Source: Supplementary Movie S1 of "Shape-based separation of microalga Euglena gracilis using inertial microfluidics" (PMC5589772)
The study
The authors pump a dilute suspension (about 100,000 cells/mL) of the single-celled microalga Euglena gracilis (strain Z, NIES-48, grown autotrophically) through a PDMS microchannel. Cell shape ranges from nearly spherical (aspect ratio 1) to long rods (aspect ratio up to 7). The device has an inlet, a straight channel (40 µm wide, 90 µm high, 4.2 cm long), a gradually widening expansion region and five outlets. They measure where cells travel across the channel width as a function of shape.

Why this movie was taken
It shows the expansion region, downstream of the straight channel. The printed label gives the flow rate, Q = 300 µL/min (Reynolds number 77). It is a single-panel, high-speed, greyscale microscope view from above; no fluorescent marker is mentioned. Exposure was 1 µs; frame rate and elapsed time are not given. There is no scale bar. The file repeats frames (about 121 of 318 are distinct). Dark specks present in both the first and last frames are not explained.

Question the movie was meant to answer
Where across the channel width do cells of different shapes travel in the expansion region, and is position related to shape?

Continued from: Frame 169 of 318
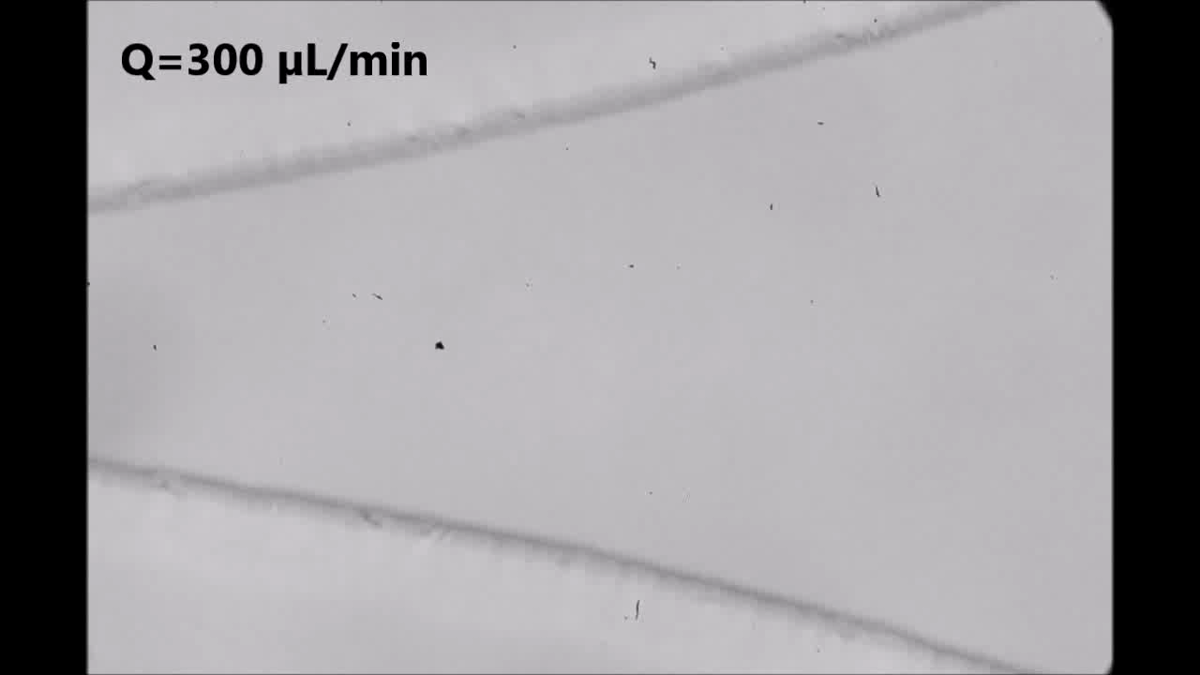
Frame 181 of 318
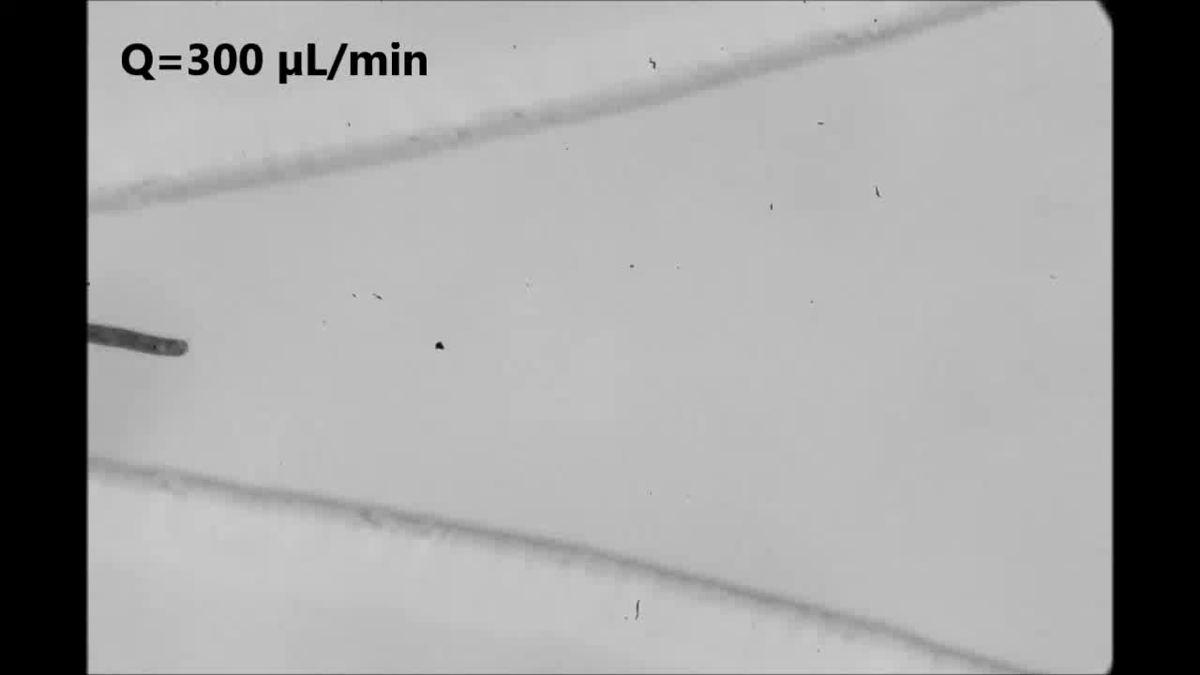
A third slender Euglena enters after the empty interval, and it travels closest to the midline of any cell so far. The centre of its visible part lies within about 5% of the half-width, although its tilt puts the leading tip about 10% out. The part in view is already about six times as long as wide and the trailing end is still hidden, so this is among the most elongated cells here. All three slender rods have now run close to the midline, while the four broader cells ran wide. That strengthens the link between slenderness and inner lanes, but still cannot separate girth from length.

The rod lies about 10° across the stream. Near the midline, shear is weak, so if it turns next, slowing, spreading flow should probably dominate and increase the tilt. The pellicle holds a smooth, gently bent cylinder with a rounded tip. The dark spot near that tip coincides with a fixed speck already there, so it is not an organelle.

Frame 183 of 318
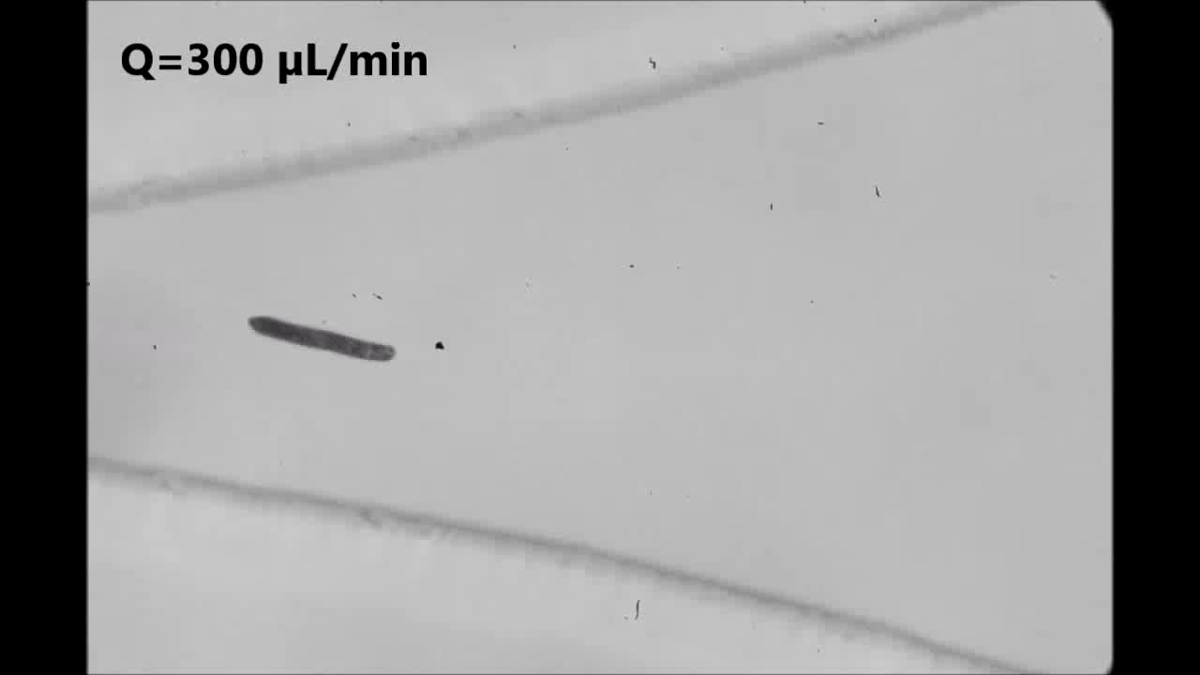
The third slender Euglena is turned further across the stream as it flows downstream, rising from about 10° to roughly 13°. An increase is what was predicted near the midline, but it is smaller than expected: the channel at the cell widens by about a quarter, and slowing, spreading flow should take a passive rod to about 16°. The rod straddles the midline, with its ends on opposite sides, so opposing shear probably nearly cancels. The direction supports expansion-driven turning, though the size of the turn is not yet explained.

Its centre stays within about 4% of the half-width of the midline, so its innermost lane again looks inherited from upstream. Now fully visible, the cell is about seven to eight times as long as wide, at the extreme of the reported range. That suits an elongation effect, but it is also slender.

The bend stays gentle and the girth steady, so the pellicle shows no measurable yielding. Pale patches, possibly paramylon, stay near the blunt leading tip.

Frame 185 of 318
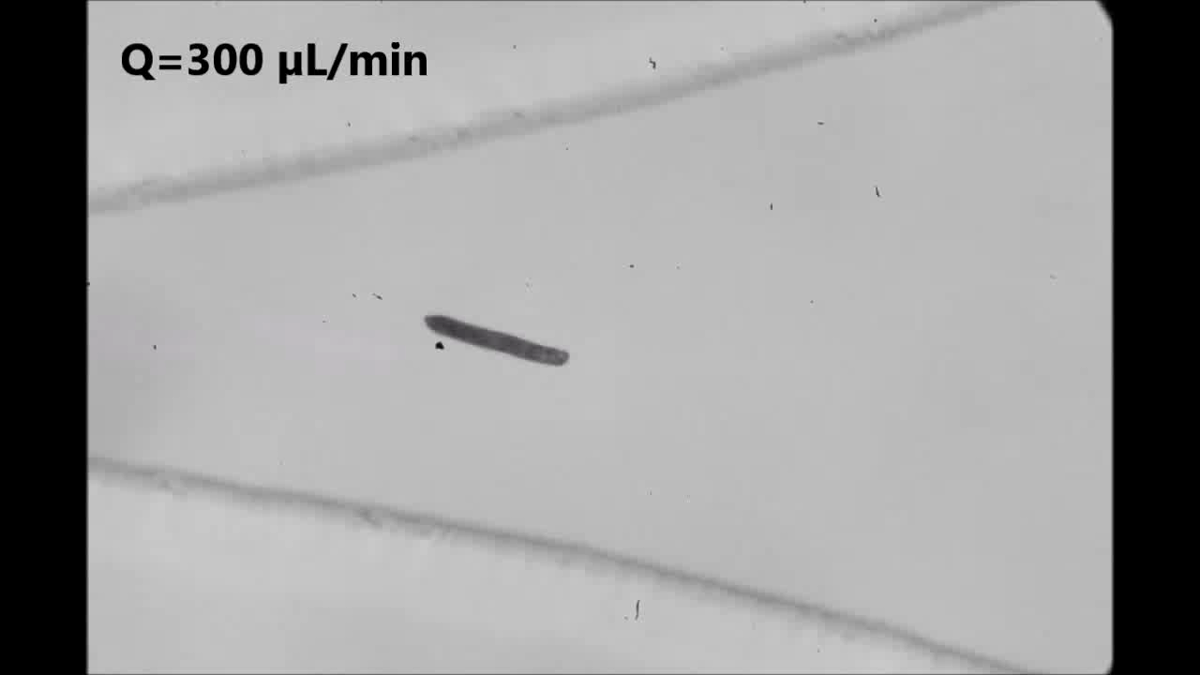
The third slender Euglena keeps turning across the stream as it is carried on, its tilt rising from about 13° to 15–16°. Expansion-driven turning still gives the right direction, but the amount is again low: the walls diverge by about a fifth over this advance of roughly 1.2 body lengths, which should take a passive rod that spreads with them to about 18°. The fast core is perhaps widening less than the walls, in line with the slow outward spread of the outer-lane cells.

The rod still straddles the midline, its centre within 5% of the half-width, so it shows no migration. Length and gentle bend hold, so the pellicle again shows no measurable yielding. The trailing tip now looks more tapered than the mottled, blunt leading end. Euglena's posterior is typically pointed, so the anterior probably leads, though focus could alter the tip's outline.

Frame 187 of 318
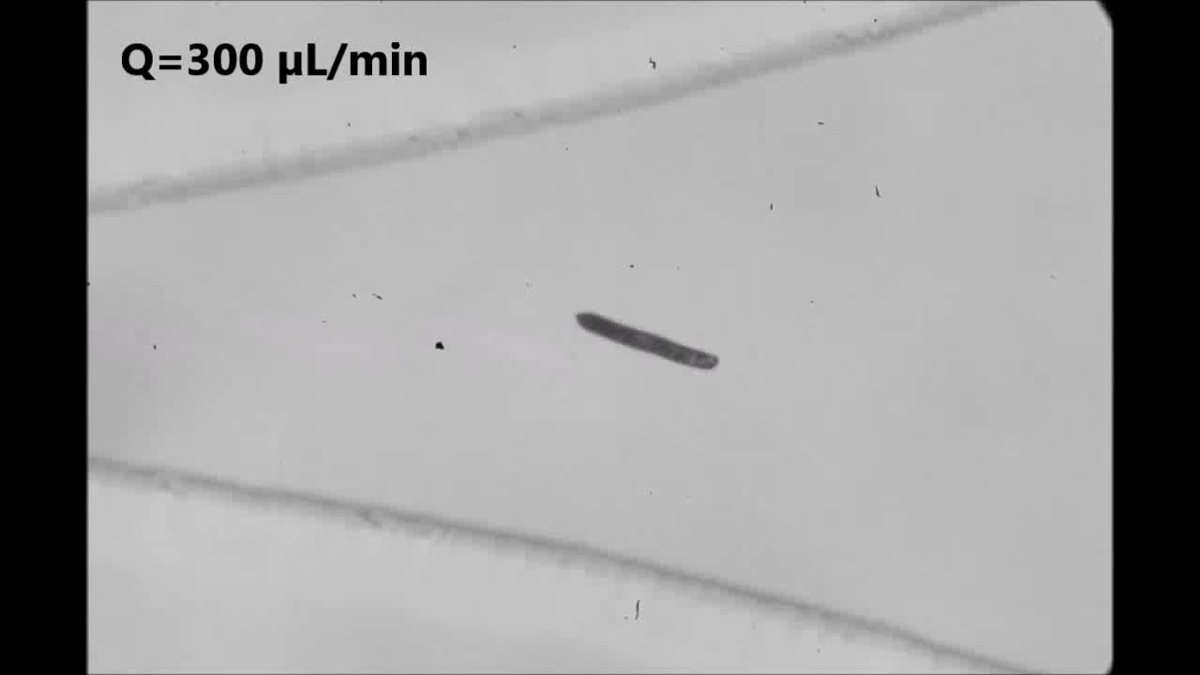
The third slender Euglena is still being turned across the stream by the flow, its tilt growing from about 15–16° to 18–19° while it advances roughly one body length. The walls diverge by about a sixth, which should take a passive rod spreading with them to about 21°. The repeated shortfall makes measurement error unlikely, but my explanation that the fast core spreads less than the walls is not confirmed: the cell's advances shrink by about as much as the channel widens. Delayed turning through cell inertia could also contribute. A tilt in depth would help mainly if it put the ends in slower layers.

Its centre lies only about 4% of the half-width off the midline, unchanged within error, so there is no outward migration. Length and gentle bend hold, again giving no measurable pellicle yielding. The pointed trailing tip and pale, mottled leading end persist, favouring real polarity of the cell over focus. They fit an anterior-first orientation, but the body also narrows slightly toward the leading end and no flagellum is resolved, so this stays uncertain.

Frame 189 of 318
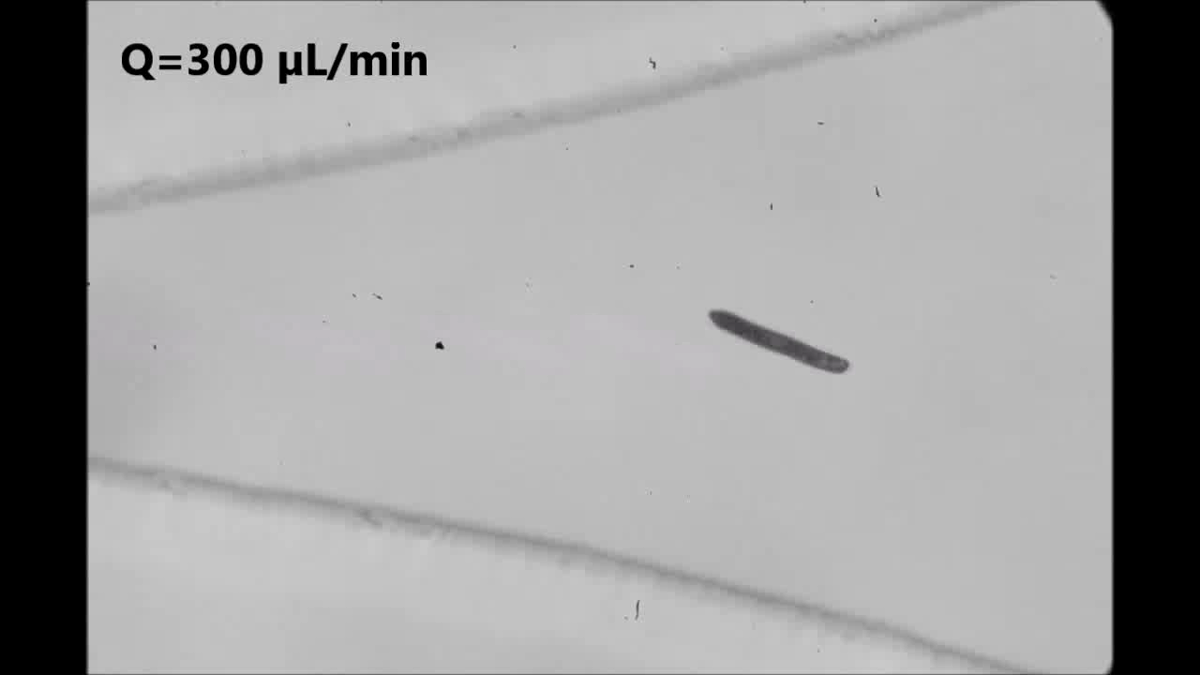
The third slender Euglena keeps being swung across the stream, its tilt rising from about 18–19° to 21–22° as it moves just under 0.9 of a body length. The walls diverge by about 15%, which should take a passive rod to about 24°, so the shortfall persists. The cell's advances again shrink about in step with the widening, which weakens my idea that a jet-like core spreads less than the walls near the midline. Delayed turning now seems more plausible: if this step lasts about 0.1 ms, as estimated for the first rod, water next to a cell this size probably cannot fully adjust. This remains a guess.

Its centre stays about 4% of the half-width off the midline, so turning has not moved it outward. Length and girth hold, with no measurable pellicle yielding. A pale oval at mid-body is clearer, perhaps the nucleus or a paramylon grain, though focus or compression could explain that change.

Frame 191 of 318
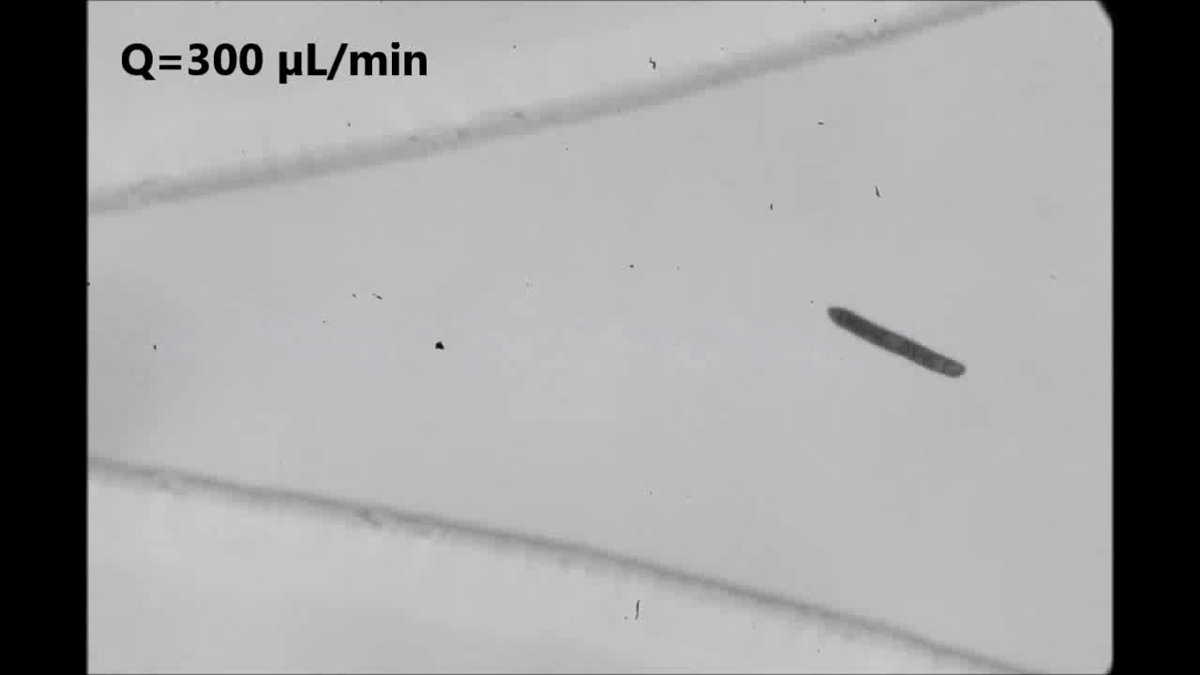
The third slender Euglena is still being levered across the stream: its tilt grows from about 21–22° to 24–25° as it is carried roughly 0.8 of a body length. Its two ends move slightly apart across the channel, in opposite directions, while its centre stays about 3–4% of the half-width off the midline. That is how spreading flow should turn a rod straddling the midline, rotating it without pushing it sideways.

The walls diverge by about 13%, which should take a passive rod to roughly 27°. The shortfall of about 2° therefore continues, which fits delayed turning but does not prove it. Projected length holds within error, so a large change of tilt in depth is unlikely.

The pellicle shows no measurable yielding. The pale oval keeps its place at mid-body, which favours a real internal body, perhaps the nucleus or a paramylon grain, over a passing focus or compression change.

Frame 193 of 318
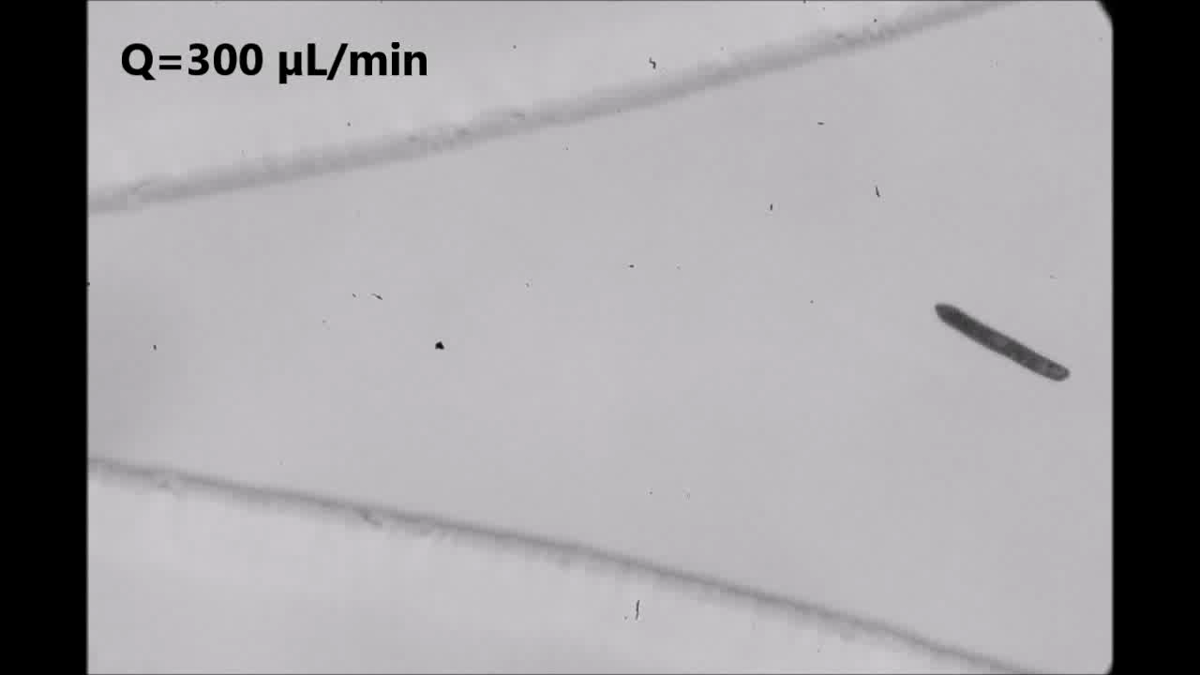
The third slender Euglena is still being swung crosswise, its tilt rising from about 24–25° to 28° as the slowing stream carries it 0.7 of a body length, a shorter step than before. The walls diverge by about 11%, which should take a passive rod to roughly 29–30°. Summed since its first full view, the cell has turned from about 13° to 28°, while the channel has about doubled in width, enough to predict roughly 44°. The small shortfalls all have the same sign, so the cumulative one is probably real. Delayed turning through inertia or weaker sideways stretching along the cell than the walls imply could explain it.

The cell's centre stays within about 2–4% of the half-width, so turning still causes no outward migration. Unchanged projected length and girth show no measurable pellicle yielding, and the pale mid-body oval keeps its place, still favouring an internal body.

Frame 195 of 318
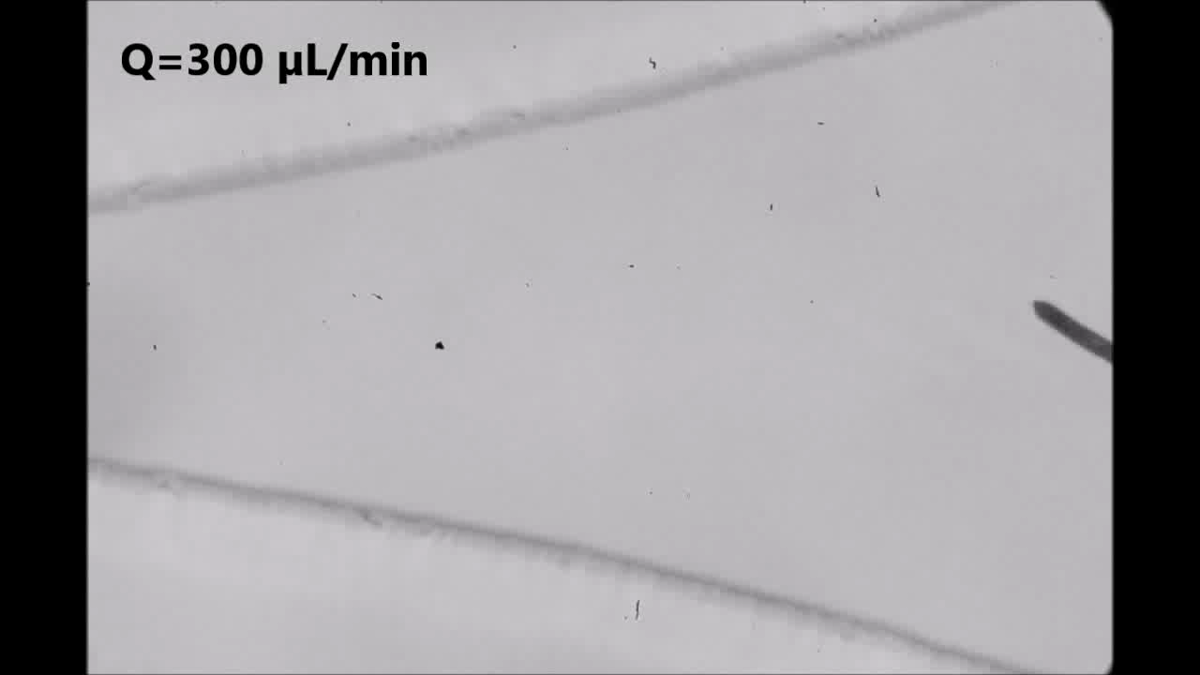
The third slender Euglena is leaving still being swung crosswise by the spreading flow. Because the leading half is now out of view and the body is bent, only the trailing half can be compared fairly: its tilt rises from about 30° to 34°. That matches the recent pace, and a further widening of roughly a tenth would take it to about 35–36°, so this step adds a little to the cumulative shortfall.

The trailing end advances about 0.65 of a body length and edges slightly farther from the midline. The turn accounts for much of that small sideways shift, so it need not mean the whole cell is migrating. The walls at the cell's centre are out of view, so its lane can no longer be measured accurately there.

The visible half keeps its girth and tapered end, so the pellicle shows no obvious yielding. The cell remains an innermost-lane track up to its exit, supporting the link between slenderness and inner lanes without separating length from girth.

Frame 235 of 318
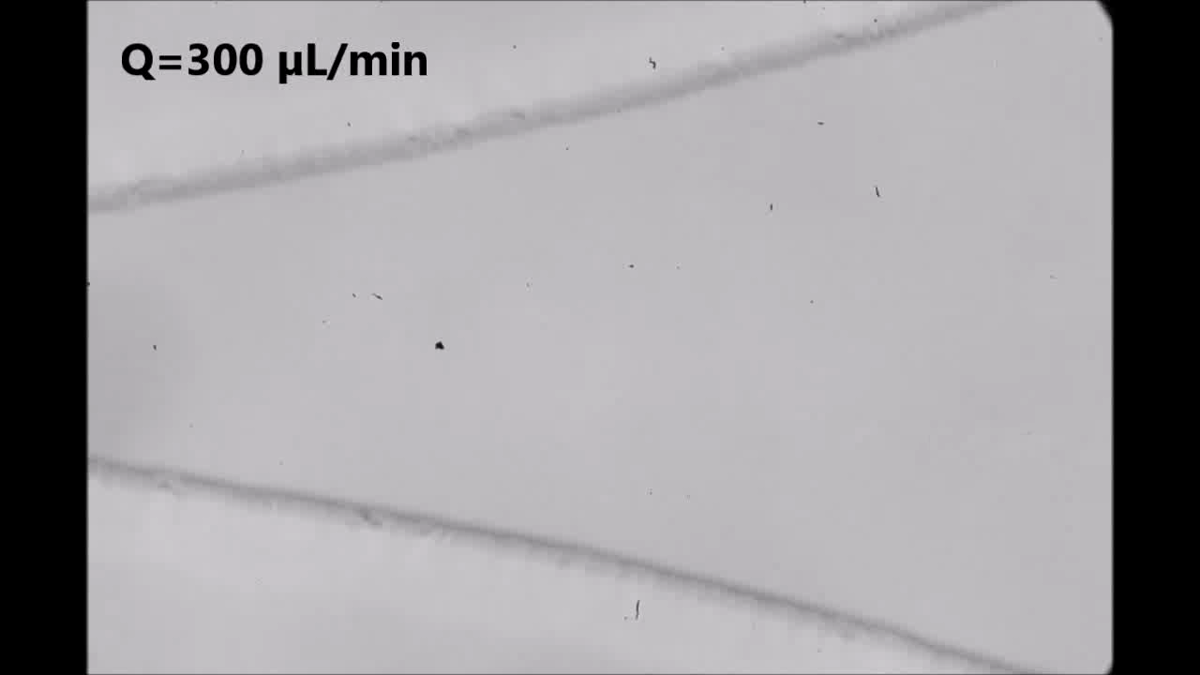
Shear is tumbling a new Euglena end over end as it passes through an outer lane, after the slender rod leaves and the stream empties. This club-shaped cell, about three times as long as wide, enters blunt end first, lies almost squarely across the stream mid-passage, then travels with its tapered, probably posterior, end leading: a continuous turn of roughly 150°, fastest while the cell lies crosswise. The sense fits faster midline-side fluid. Expansion alone should stall a cell crosswise, so turning past that point implies that shear dominates here, unlike near the midline. Length and outline hold within error, so the rigid-looking pellicle turns as one body.

Its lane runs from about 35% to 32% of the half-width, like the other outer cells. It is about half the last rod's length, yet only about a quarter wider at its blunt end and slimmer at its tip, so its average girth is about the same. This weakens my girth explanation and favours length or elongation, though eight cells cannot settle it. The stream is empty again.

